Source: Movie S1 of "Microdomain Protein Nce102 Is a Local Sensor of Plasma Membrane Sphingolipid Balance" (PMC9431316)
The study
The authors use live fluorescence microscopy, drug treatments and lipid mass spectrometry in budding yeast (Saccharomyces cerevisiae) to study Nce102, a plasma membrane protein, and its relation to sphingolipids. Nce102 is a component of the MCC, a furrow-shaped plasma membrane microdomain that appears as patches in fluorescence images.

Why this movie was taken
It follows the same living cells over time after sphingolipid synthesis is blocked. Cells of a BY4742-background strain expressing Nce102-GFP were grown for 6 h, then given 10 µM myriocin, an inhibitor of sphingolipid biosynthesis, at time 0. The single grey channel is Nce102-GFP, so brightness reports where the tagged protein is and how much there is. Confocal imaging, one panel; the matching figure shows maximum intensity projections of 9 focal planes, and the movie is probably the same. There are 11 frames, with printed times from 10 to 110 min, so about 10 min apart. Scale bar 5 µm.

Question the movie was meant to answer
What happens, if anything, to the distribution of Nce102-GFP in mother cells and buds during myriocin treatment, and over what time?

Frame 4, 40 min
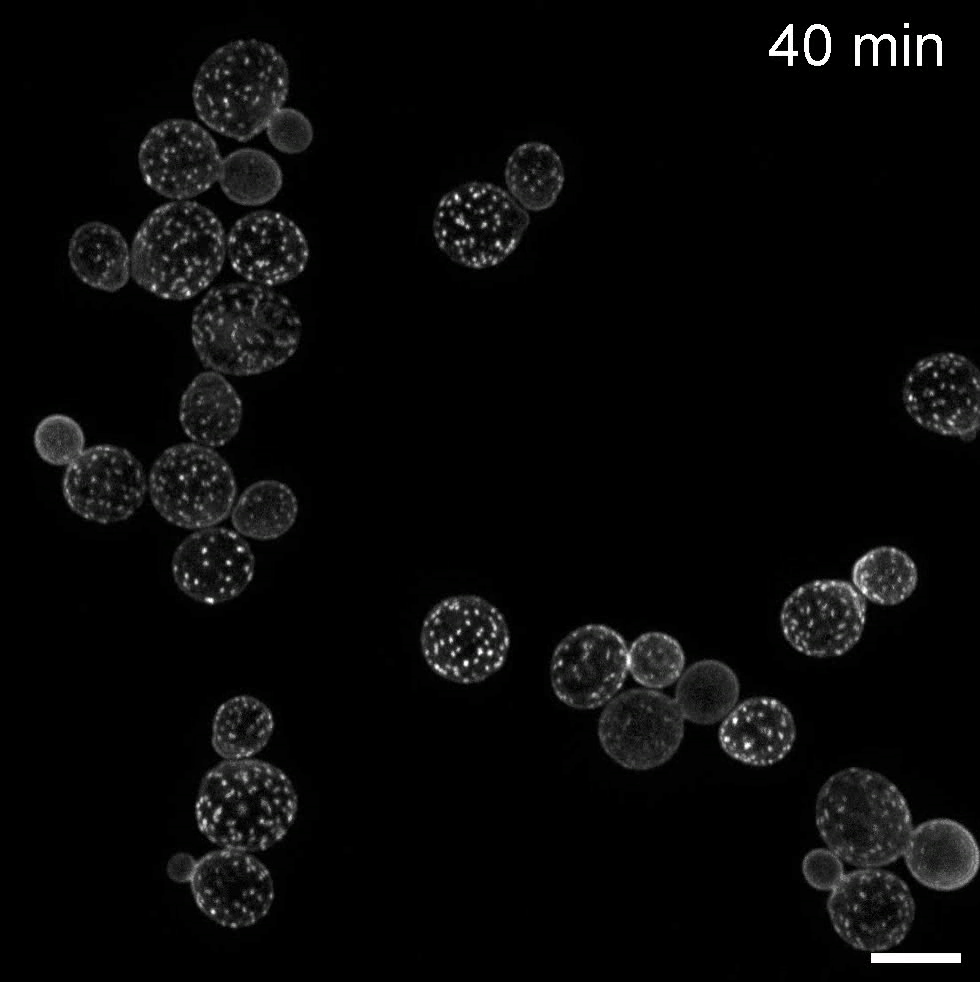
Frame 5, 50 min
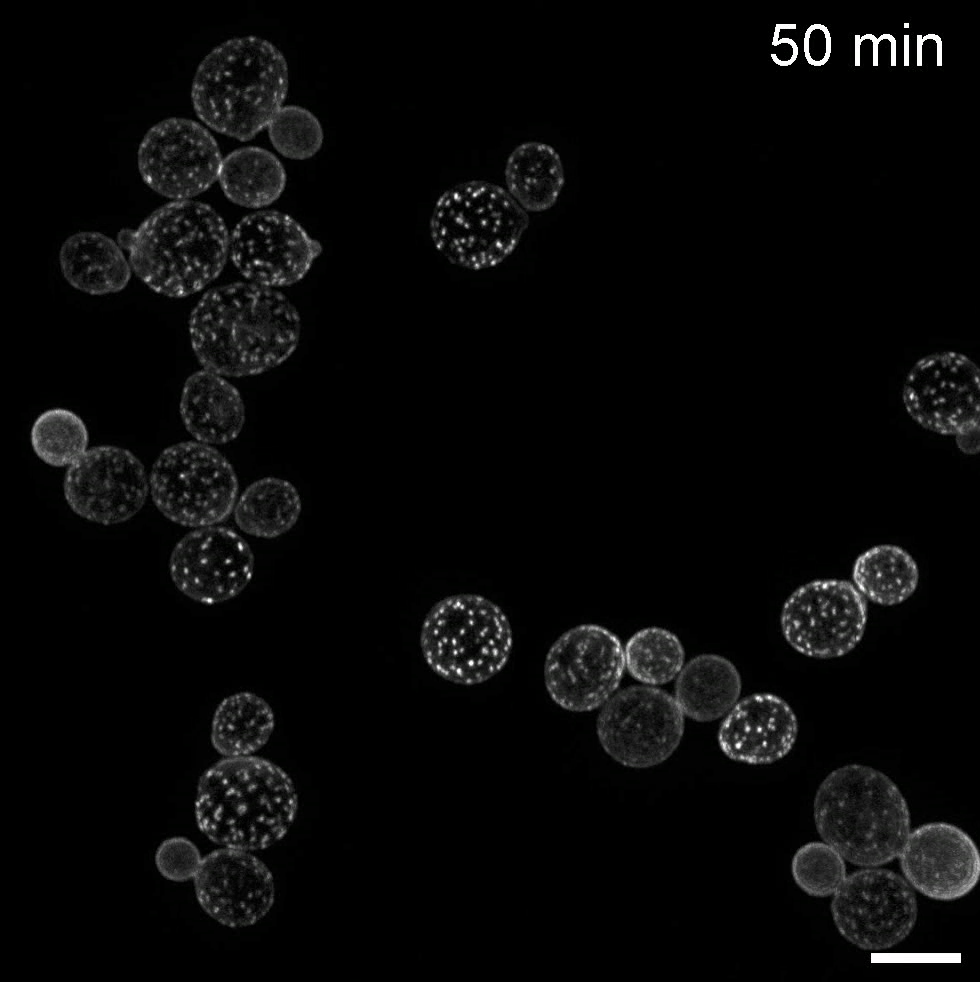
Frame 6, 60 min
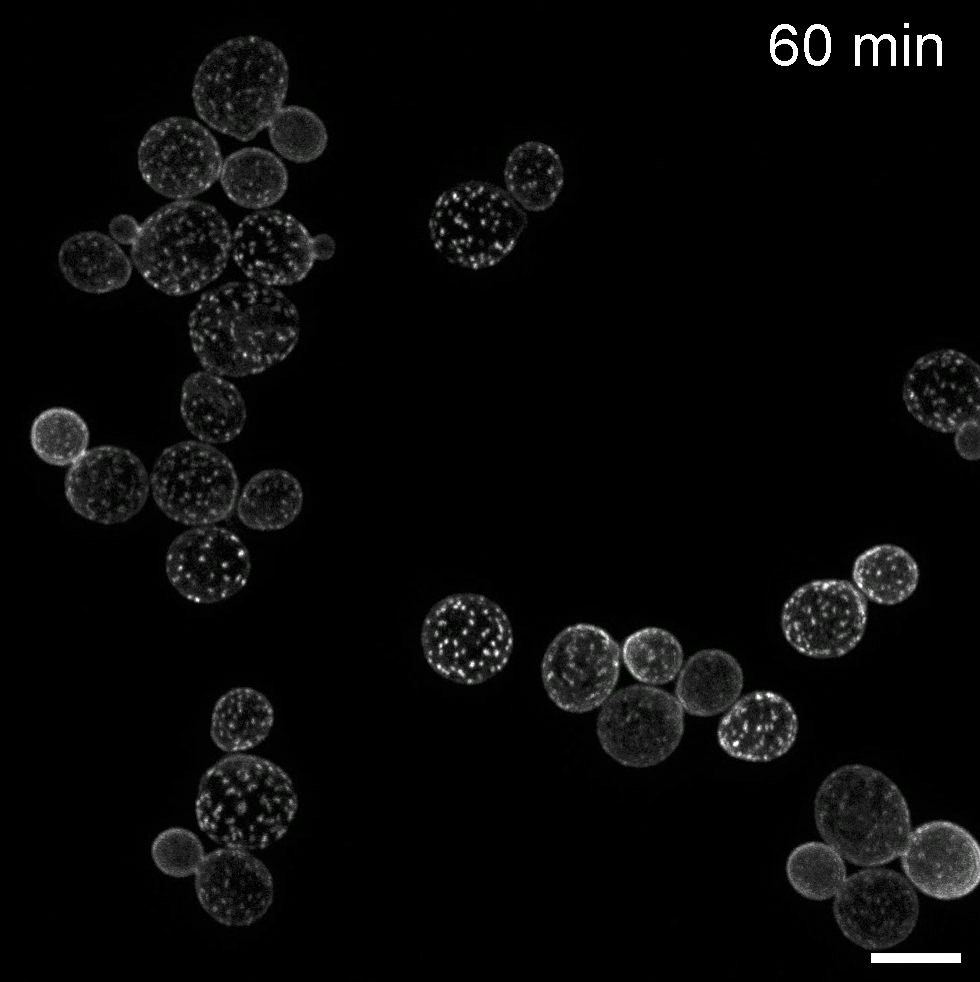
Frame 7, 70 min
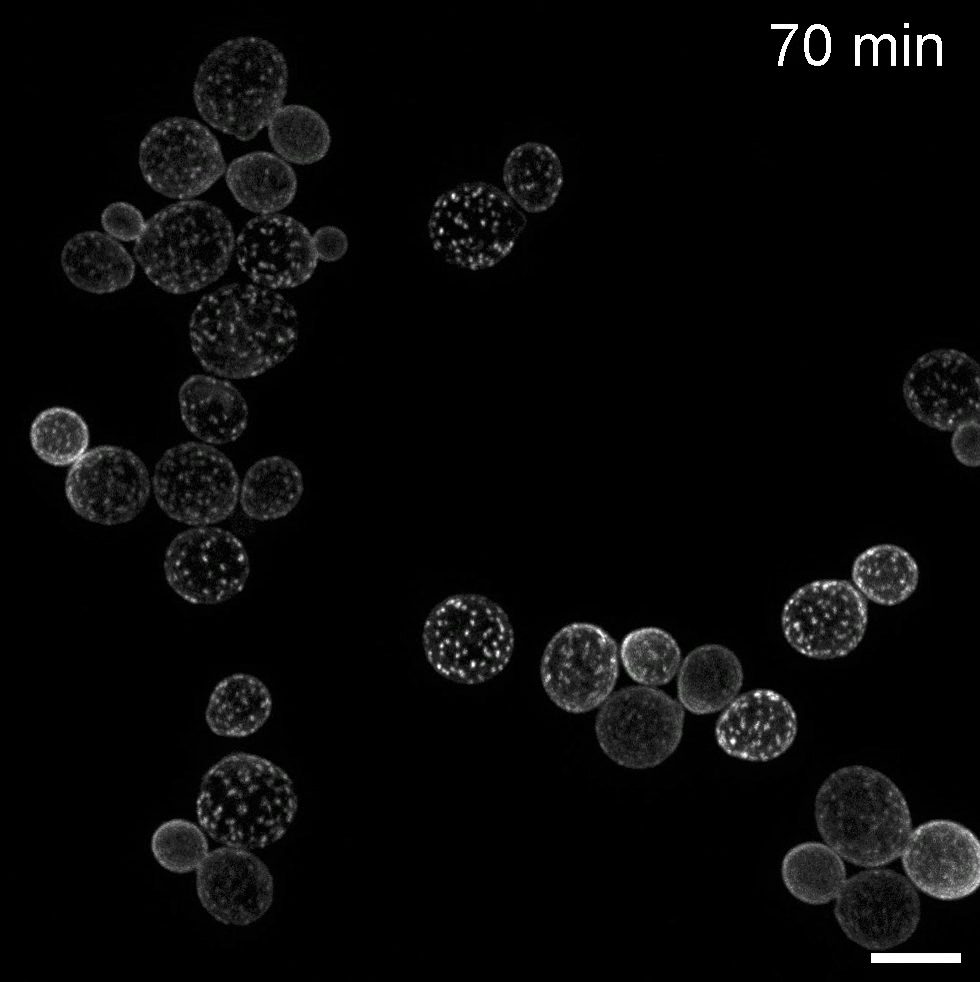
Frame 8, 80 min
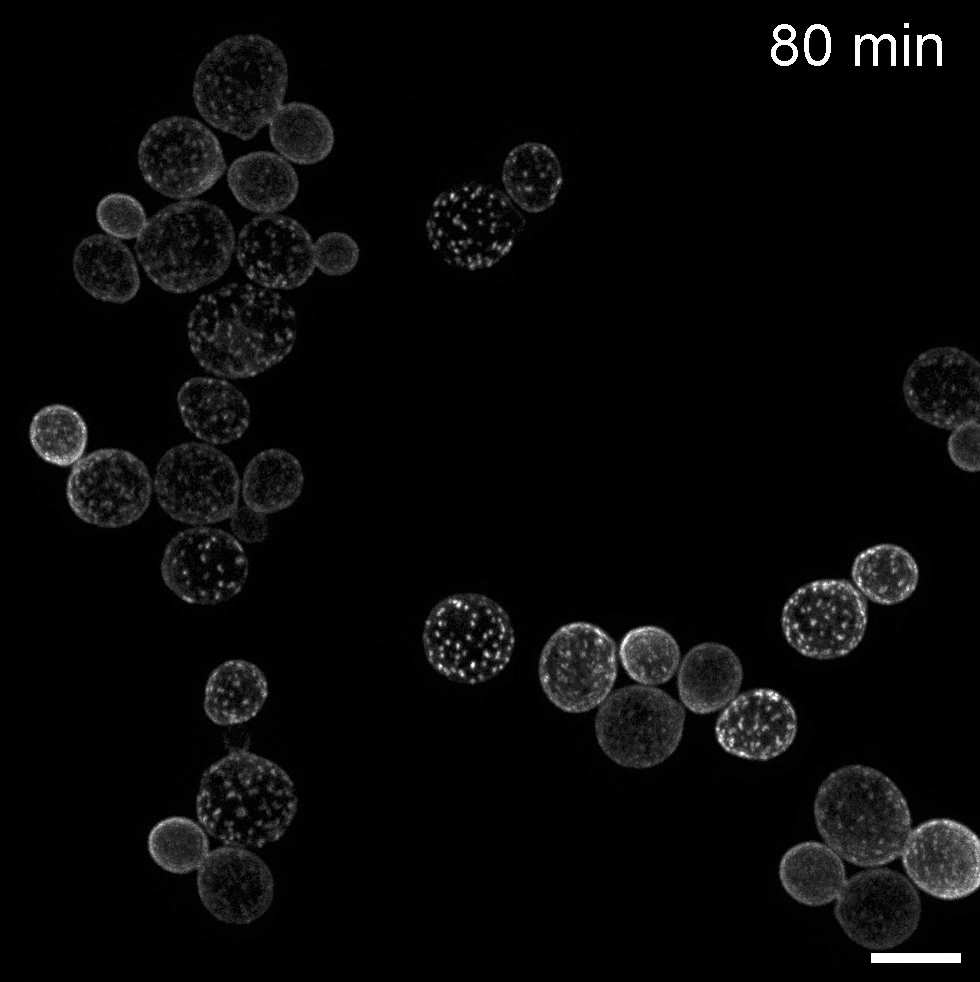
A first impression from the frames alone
A second mother seems to regain Nce102 patches and brightness after her bud stops growing, while myriocin is still present. Seen: this mother starts with strong patches, becomes dim and weakly patched around 40-60 min while her bud brightens, then from about 80-110 min looks brighter again with clearer dots, after her outline has separated from the bud's at about 80 min. The notes describe recovery only in the large lower-right mother, whose patches and membrane also strengthen late. Two pairs with similar timing make a single focus shift less likely. Known: growth and secretion are directed to the bud and then to the neck at cytokinesis. Inference: Nce102 loss in mothers may be a reversible, bud-growth-dependent state, with delivery or retention restored when bud growth ends, rather than a simple one-way readout of sphingolipid depletion. Intensity equalisation could inflate apparent brightness, but it would not lift this mother while others keep dimming.

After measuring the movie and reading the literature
Some mother yeast rebrighten, mostly diffusely, after budding
While a drug blocks sphingolipid production, 6 of 9 mother yeast cells whose buds filled out early regained relative brightness of a membrane protein, but in five of those six, including the cell pointed out here, the protein stayed mostly spread out and did not rebuild the bright patches.

Nce102-GFP marks membrane furrows (MCC) as patches. The authors block sphingolipid synthesis with myriocin and report that patches fade in mothers as buds grow. The first reader saw one mother that seemed to recover both brightness and patches.

Limits come first. There is one movie, no untreated time-lapse, no raw stack and no marker of patches or cytokinesis. Frame histograms are nearly identical and noise grows, so absolute gain cannot be shown.

The relative brightness gain is real. The left mother fell from 49 to 32 by 50 min and reached 53 by 110 min. The half away from her bud doubled from its trough, and she moved from rank 16 to rank 2 of 18 cells while touching neighbours kept dimming.

The patch recovery is not. Dot amplitude rose only briefly at 90 min, and relative to cell brightness it fell from 0.75 at 50 min to 0.48 at 110. She refilled diffusely. The comparison mother at lower right gained dot amplitude 1.7-fold, but relative to her brightness only in the last frame (0.63 to 0.82). The contrast measure that favoured her also rose in a dimming cell (n11). Partial patch return is thus possible in one cell and not established.

Across the movie, 6 of 9 mothers with early-completed buds rose by more than 10%, against 0 of 5 with late buds (p = 0.028, grouped after looking). With a 5% cut it is 6 of 9 against 1 of 5, p = 0.13, and the correlation over all 14 mothers is weak. Three early mothers did not rise, and one cell with no assigned bud stayed bright. The link to bud completion is suggestive.

The most likely cause is the ordinary budding cycle: secretion goes to the bud, then the neck, then uniformly to the mother in G1 (PMC7291136), while myriocin raises Nce102 synthesis. The turn in the left mother came as her bud stopped growing, just before the neck signal peaked. Delivery was not measured; this is inference. It fits the reader's idea that brightness is reversible and tied to bud growth, and goes against restored retention in the left mother.

The source paper does not state the regain, though one mother in Fig 4A seems to brighten as her neck lights up. What is left as new is a small point: level recovers in some mothers while patches mostly do not. Raw stacks with Pil1 and Myo1 markers, with and without myriocin and aligned to cytokinesis, would decide it.

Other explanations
1) Display equalisation and rising gain, about 15% as main cause. For: constant percentiles, growing noise; size of the rise is certainly uncertain. Against: a monotonic frame-wide rescaling cannot move A from rank 16 to rank 2 of 18.
2) Restored MCC retention (the first reader's reversible state): about 5% for A; at most 20% as a contributor in B. For: B dot amplitude up 1.7-fold. Against: relative to mean, B rises only in the last frame; A, n57, n48, n44, n43 show none.
3) Cell-to-cell differences in myriocin-induced synthesis, unrelated to the cycle: about 20%. For: n46 high without its own bud; n10, n11, n40 do not rise; plateau/trough correlation weak. Against: 4 of 5 late-bud mothers do not rise at all and the fifth by 9%.
4) Focus or glare, below 5%. Against: neighbours n2 and n77 keep dimming; far half of A rises most.

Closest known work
Nearest: PMC9431316 (source, opened): same movie, loss in mothers and increased synthesis; regain visible in Fig 4A but not stated. PMC7291136 (opened by passages): uniform secretion in mother G1, to bud, to neck, with slow diffusion; explains the pattern in principle, not about Nce102 or myriocin. PMC10399987 (opened by passages): under myriocin most tested membrane proteins unchanged or increased at the surface; no Nce102 hit. PMC7690685 (opened by passages): myriocin releases Nce102 from MCC and prevents its internalisation; no cell-cycle regain. PMC6723945 (opened by passages): review, myriocin induces Nce102 expression; no mother time course. Left as new: the single-cell regain, mostly diffuse, in 6 of 9 early-bud mothers of one movie.

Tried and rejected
Watershed segmentation broke dim patchy cells; replaced by tracked ellipses. Spot counts uninformative because noise peaks count late. n44 and n43 ellipses missed frame 1, so frame 1 ignored for them. Bud fits of n2 before 80 min and edge-clipped buds of B and n38 unreliable. Assignment of bud n47 to n43 rests on contact and neck signal. Gain correction not applied because compression changes between frames 5 and 6. First patch-persistence run returned nothing; repeated faster. Late matching of dots to early dots failed for most cells except n36, n42, n10 and n11, so it cannot separate new patches from cell rotation. Contrast rise alone rejected as proof of patch return because n11 shows it too. Searches gave no report of the regain.

